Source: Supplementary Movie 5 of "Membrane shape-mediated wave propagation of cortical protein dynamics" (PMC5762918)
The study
The authors combine modelling and live imaging of RBL-2H3 cells (a rat tumour mast cell line), sensitised with IgE and stimulated with multivalent antigen. They study travelling waves of proteins at the ventral cell cortex, already reported in these cells, and ask whether membrane mechanics has a part in them.

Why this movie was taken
It is one of the osmotic shock experiments, used to alter membrane tension. Cells express FBP17-GFP, a fluorescently tagged F-BAR protein that binds membrane and active Cdc42. TIRF microscopy shows the protein at or near the membrane facing the coverslip. Single panel, inverted grey scale: darker means more FBP17-GFP. Cells were perfused with normal buffer (300 mOsm) for 100 s, then hyperosmotic buffer (2X, 600 mOsm) for 25 s, twice; solution in the chamber is exchanged in under 1 s. The printed clock runs from 0 to 349 s over 350 frames, about 1 s per frame. Scale bar 20 µm.

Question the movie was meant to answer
Does changing the osmolarity of the buffer affect the cortical distribution and dynamics of FBP17, and if so, how and when?

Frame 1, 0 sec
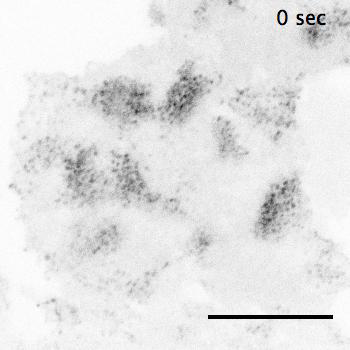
These mast cells are spread flat on the coverslip, and FBP17 cycles between their cytosol and the inner face of the ventral membrane. Its F-BAR domain binds and helps curve the membrane, while another region binds active, GTP-loaded Cdc42. Through N-WASP, proteins of this family can promote Arp2/3-driven actin assembly. In antigen-stimulated RBL cells, earlier work found that recruitment and release repeat as travelling waves, in which successive stretches of cortex gain and lose protein while individual molecules need not travel far.

The experiment probes whether this cycle senses membrane mechanics. Raising osmolarity to 600 mOsm should draw water out within seconds, shrinking the cells and probably lowering membrane tension. A slacker membrane should be easier to bend, which could favour F-BAR assembly, but shrinkage also concentrates the cytosol and can disturb actin or ion signalling.

Now, in isotonic buffer, the cortex is already patterned. FBP17 is concentrated in separate patches roughly 5–10 µm across, each built of many fine puncta, while the membrane between them carries little. The puncta are probably small curved-membrane or endocytic assemblies. Most patches lie under what appears to be a single broad cell, nearly 50 µm wide, with neighbours at its edges. Their different strengths fit regions of one cortex at different phases of recruitment, although one frame cannot show that they travel.

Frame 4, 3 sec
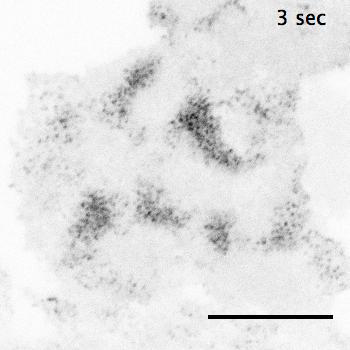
FBP17 is travelling across the ventral cortex as waves in isotonic buffer, so the patches seen at the start are snapshots of moving recruitment zones. Within 3 s, zones advance several micrometres, roughly 1–2 µm/s, while the cell margins barely move, ruling out cell migration as the cause.

Near the middle of the large cell, two separate zones join into one continuous band as the cortex between them recruits FBP17. That stretch first gains a diffuse haze, which resolves into distinct puncta a second or so later. Membrane left behind empties just as fast, and the zone near the free edge opposite thins to scattered puncta. This order suggests that FBP17 first binds broadly, perhaps through active Cdc42 or lipid, then clusters on curved sites, with delayed inhibition probably releasing it. One-second sampling cannot exclude some sliding of puncta, but local assembly and release explain the filling and clearing better.

This is the unshocked baseline: fast, patchy, asynchronous cycling.

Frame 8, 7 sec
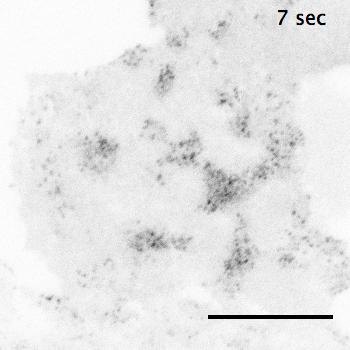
The cortex is still cycling FBP17 in isotonic buffer, with zones extending, fusing, dying out and starting anew within 4 s. The bent central zone grows along its leading arm to the cell margin by about 5 s, then advances at roughly 1 µm/s. By 7 s it has met a small cluster left by the neighbouring zone, and recruitment fills the gap into one patch.

The arm's older part, strongest at 3 s, loses FBP17 unevenly: the haze fades first, leaving separate puncta that thin out over the next seconds. FBP17 clustered on curved sites is probably released more slowly than a loosely bound pool.

A new zone appears at 6 s in quiet cortex as haze and has puncta by 7 s, repeating the earlier order. This could be a local initiation or a faint incoming wave becoming detectable. Meanwhile, a strong neighbouring zone disappears. Such rapid turnover is normal here, so any shock effect must exceed it.

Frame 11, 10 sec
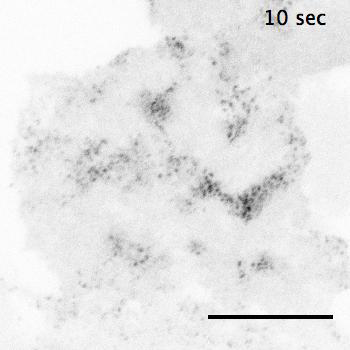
The cortex is still making FBP17 waves in isotonic buffer, and the fused central patch now narrows into a V-shaped front as recruitment moves outward and release cuts in behind it. Its strongest part advances about 4–5 µm in 3 s, about 1.5 µm/s, while its outer arm strengthens toward the cell edge. FBP17 leaves the cortex inside the V, which fits delayed inhibition or local refractoriness trailing the front, though neither is measured here.

Elsewhere, an isolated round zone becomes a compact cluster of puncta by 8–9 s. By 10 s it has loosened, while scattered puncta occupy a broad stretch of adjoining cortex where only faint haze was visible at 9 s. Such near-simultaneous recruitment is hard to explain by puncta sliding and supports local assembly from the cytosol, on cortex probably already primed by Cdc42 or lipid. Two other zones shift and thin, so the cycling remains asynchronous.

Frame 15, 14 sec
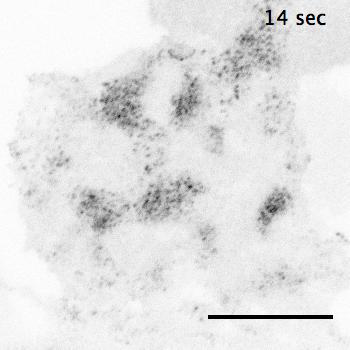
The cortex still cycles FBP17 in isotonic buffer, but its waves now break and split as well as fuse. The V-shaped front loses FBP17 near its vertex by 11 s, stranding the outer arm as a compact bar that shortens and drifts outward at under 1 µm/s, slower than before. The isolated upper zone widens by 11 s, forks at 12 s and by 13 s has become two patches about 10 µm apart, with depleted cortex between them. Release at the origin while recruitment continues at both flanks is what an excitable cortex with a refractory tail should do.

The scattered puncta gather into a column by 12 s. At 13 s the column's foot joins the V's remnant in a broad band that touches a neighbouring zone; by 14 s the junction has thinned. This fits mutual blocking where waves meet, though one encounter cannot establish it. A separate large zone assembles beside the adjoining cell.

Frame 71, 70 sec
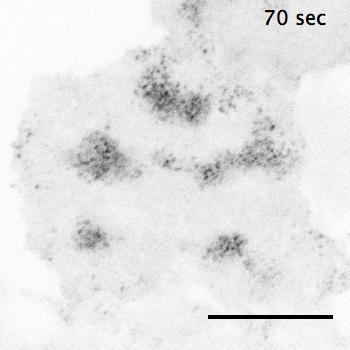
After almost a minute more in isotonic buffer, the cortex is still cycling FBP17 at full strength, so neither antigen-driven excitation nor the fluorescent pool has visibly run down. The cells keep essentially the same footprint, and separate punctate zones still alternate with depleted membrane.

The cycle now has a measurable recurrence. Mid-cell and upper patches seen at 58 s clear, then recruitment returns at nearly the same places by 70 s; a lower patch strong at 56 s also recurs by 70 s. This gives a local period of about 12–14 s. Between visits, the mid-cell zone sweeps toward the lower part of the cell at roughly 1–1.5 µm/s, broadening and then breaking into separate arcs. By 65–66 s, FBP17 nearly encircles emptied cortex above it. Recruiting rims around depleted interiors strengthen the case for refractory membrane behind each front, whose recovery probably sets the period. The first hyperosmotic shock must be judged against this steady rhythm.

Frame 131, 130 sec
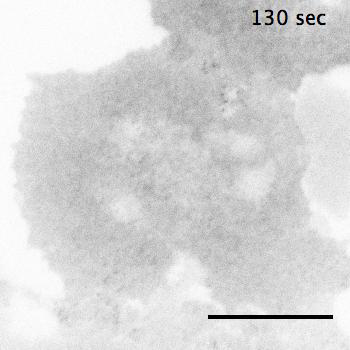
The hyperosmotic shock has silenced the FBP17 waves. The cortex keeps cycling for about 4 s after the 2X label appears at 99 s. From 103 to 105 s, FBP17-poor areas open beneath the cells, and haze then rises to about twice the level between waves. Clusters caught part-way fade in place instead of travelling on, the last puncta fringing the cleared areas, and after 109 s no recruitment zone crosses the cortex. Water loss has probably concentrated the cytosol while clusters disperse; TIRF cannot separate that pool from diffuse membrane binding.

Cells keep almost the same footprint, so they probably shrink mainly in height. The cleared areas, up to about 8 µm across, probably mark ventral membrane that has lifted or organelles that exclude cytosol. They persist until 129 s, about 4 s after the 2X label goes, then largely fill by 130 s as the haze weakens, fitting water re-entry and reswelling. The similar lag at both switches suggests delayed arrival of the buffer.

A slacker membrane thus does not, during shock, favour F-BAR assembly as first suggested, though crowding, ionic strength or actin disruption could also block it. A few puncta near the upper cell junction from about 120 s show clustering is not wholly abolished. Waves have not yet resumed.

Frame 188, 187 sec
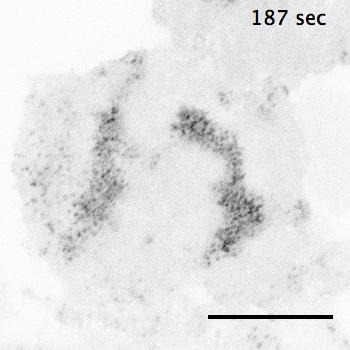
The cells have regained their FBP17 waves in isotonic buffer, so the hyperosmotic block is reversible. The restart begins almost as soon as they reswell: at 131 s, about a second after the FBP17-poor areas fill and while haze is still strong, puncta assemble at one mid-cell site. By 134 s recruitment around it is over 10 µm wide, then other sites fire within seconds. At 138 s about two-thirds of the cell's cortex holds FBP17 clusters at once, roughly twice the usual share. Protein next clears inward of the margin, leaving by 143 s mainly a ring near the cell edge, and another round starts by about 146 s. The enforced silence probably let most of the cortex recover together, leaving it ready to fire.

The haze falls to a faint background and travelling waves resume. Two bands present at 173 s break up, and FBP17 rebuilds them in nearly the same places by 187 s, about 14 s later. In between, a mid-cell zone advances at roughly 1.3 µm/s, merges with a neighbour by 180 s, then splits into arcs around depleted cortex. Bands of 20 µm or more are commoner than before shock, perhaps because neighbouring cortex remains more in phase.

The wave machinery therefore survived the shock. Recovery alone cannot separate tension from crowding or ionic strength, since all reverse together.

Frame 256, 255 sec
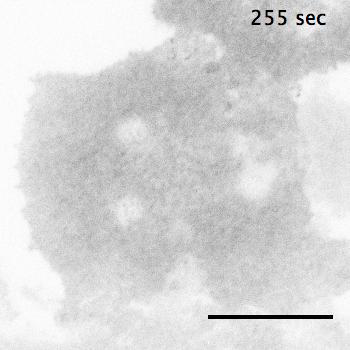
The second hyperosmotic exposure has silenced the FBP17 waves again, so the block is repeatable and not a gradual rundown. Waves are still crossing the cell at 227 s, 3 s after the 2X label returns. From 228 to 233 s FBP17-poor areas reopen, haze rises, and clusters caught part-way fade where they stand. No recruitment zone then forms or crosses the cortex to 255 s, well over one wave period. A few spots near the upper cell junction remain the exception.

The larger cleared areas lie in nearly the same places as in the first shock, which suggests fixed local features such as weak adhesion or resident organelles. A few puncta linger inside them until about 236 s, so at those spots membrane is still within TIRF's reach and has not lifted far. They change little until 254 s although the 2X label is gone by 250 s. By 255 s the smaller ones have vanished and the larger have faded and shrunk, while the haze is only slightly weaker. Such rapid filling fits ventral membrane settling back as cells reswell. The free margin, now edged with short spikes, has pulled in by roughly 0.4 µm, probably between adhesions.

At 255 s swelling has therefore begun, but the waves have not yet returned.

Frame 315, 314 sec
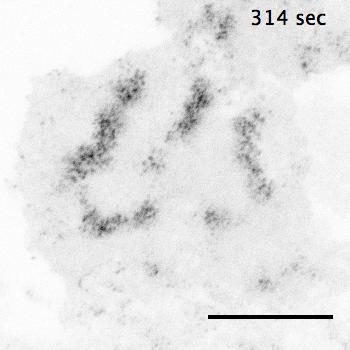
The cells have again rebuilt their FBP17 waves after shock, so two exposures have left the wave machinery working. Recruitment restarts at 256–257 s, within about 2 s of the FBP17-poor areas filling, close to the mid-cell site that led the first recovery. For the first few seconds this one cluster widens alone, its edge moving at roughly 1 µm/s. From 261 s other sites join, and by 264 s about two-thirds of the cell's cortex holds clusters together; by 269 s what remains is mainly a marginal ring and one central patch. That is too fast for a single front at the usual speed. Much of the cortex is probably equally recovered after the silence, with one spot reaching threshold first. The regional order of firing broadly resembles the first restart, so local properties seem to set it.

Travelling waves then return. At 300 s a mid-cell recruitment zone curves around emptied cortex, and the left rim expands toward the free edge at about 1 µm/s. At 307 s haze appears inside that emptied area, becomes a punctate patch about 9 µm across by 309 s, then clears from its middle. By 314 s a similar curved zone is back, about 14 s later. The middle that emptied first thus recruits again first, strengthening the idea that local recovery from refractoriness sets the period.

Bands near 20 µm recur after this shock too. Shock blocks FBP17 clustering reversibly; whether through tension, crowding or ionic strength remains open.

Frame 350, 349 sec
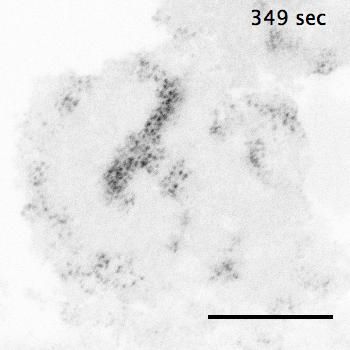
The cells keep cycling FBP17 to the end of the movie, roughly 100 s after the second shock, with no sign of lasting damage. A diagonal mid-cell band present at 335 s is rebuilt in nearly the same place by 349 s, again about 14 s, close to the period before the shocks.

In between, its lower end broadens into a front that crosses to the free margin at about 1 µm/s and frays into sparse puncta. A right-hand band and a lower patch advance inward, meet by 344 s and fuse. The right part of the fused patch then shrinks in place by 349 s and sends no clear front beyond it, which strengthens the case for mutual blocking by refractory cortex. An upper zone splits, and haze bridges its inner half to the fused patch's left remnant at 347 s, becoming puncta by 349 s. Local recruitment therefore probably rebuilds the band.

Overall, hyperosmotic buffer reversibly switches FBP17 from clustered waves to haze. Lowered tension, crowding and ionic strength remain unseparated.

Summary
In these antigen-stimulated mast cells, FBP17 cycles between the cytosol and the ventral membrane. Local recruitment, probably through active Cdc42 and lipid, builds puncta, and release clears them. Successive patches do this in turn, producing waves that travel mostly at 1–2 µm/s and recur about every 14 s. In other RBL work the lipid phosphatase SHIP1 trails FBP17 waves and marks their refractory phase (PMC11378572), a likely basis for release here.

Waves continued for about 4 s after each hyperosmotic label appeared (99 and 224 s). FBP17-poor areas then opened, haze roughly doubled elsewhere, and clusters faded in place, gone by about 109 and 234 s. After return to isotonic buffer the areas filled by about 131 and 256 s, and new clusters appeared almost at once, at 131 s and 256–257 s, from nearly the same mid-cell site. Within 7–8 s about two-thirds of the large cell's cortex held clusters together, before travelling waves resumed with periods near 15 s. Water loss probably concentrated the cytosol while clusters dispersed, and reswelling reversed this. The cells kept nearly the same footprint throughout.

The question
Yes, for hyperosmotic buffer: FBP17 switches reversibly from clustered waves to haze. The movie answers this clearly for distribution and timing, but only partly for mechanism. The frames at 0, 10 and 70 s show the baseline, those at 130 and 255 s the loss of waves, and those at 187, 314 and 349 s the recovery. Each block lasts about 22–23 s, close to the 25 s exposure, shifted by about 4–5 s at every switch, perhaps because of perfusion delay. Clustering restarts within about 2 s of the visible reswelling. A few puncta persist near the upper junction.

Tension was not measured, and crowding and ionic strength changed too. The companion hypo-osmotic movie adds a constraint: waves also stop there, but most FBP17 signal near the glass is lost and no bright haze forms. Opposite volume changes both block waves, so no rule in which less tension, or less crowding, simply helps clustering fits both; waves may need an intermediate state.

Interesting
First, rounded FBP17-poor areas open beneath shocked cells, in nearly the same places both times, and fill as they reswell (130 and 255 s). The ventral membrane may lift where adhesion is weak, though organelles could exclude cytosol instead, and puncta lingering inside some areas argue that lifting there is incomplete. I am sure of the areas but not of the cause. Interference reflection imaging, used by the authors on an unshocked cell, would help if repeated during shock with a cytosolic dye.

Second, each restart begins at one favoured site and then recruits most of the cell within seconds, in a similar regional order. Shock probably holds the cortex silent until most of it has recovered, resetting it to a common phase. I am confident of the near-synchrony and moderately so of the reset. Brief shocks given at different phases, followed by whole-cell phase maps, would test it.

Third, puncta lag haze by about half a second on average, both in forming and in fading, suggesting broad binding before clustering and slower release of clustered protein. The lag is shorter than the frame interval, so I am only moderately sure. Faster imaging with a Cdc42 sensor, single-molecule tracking and FBP17 mutants defective in membrane or Cdc42 binding would test this.

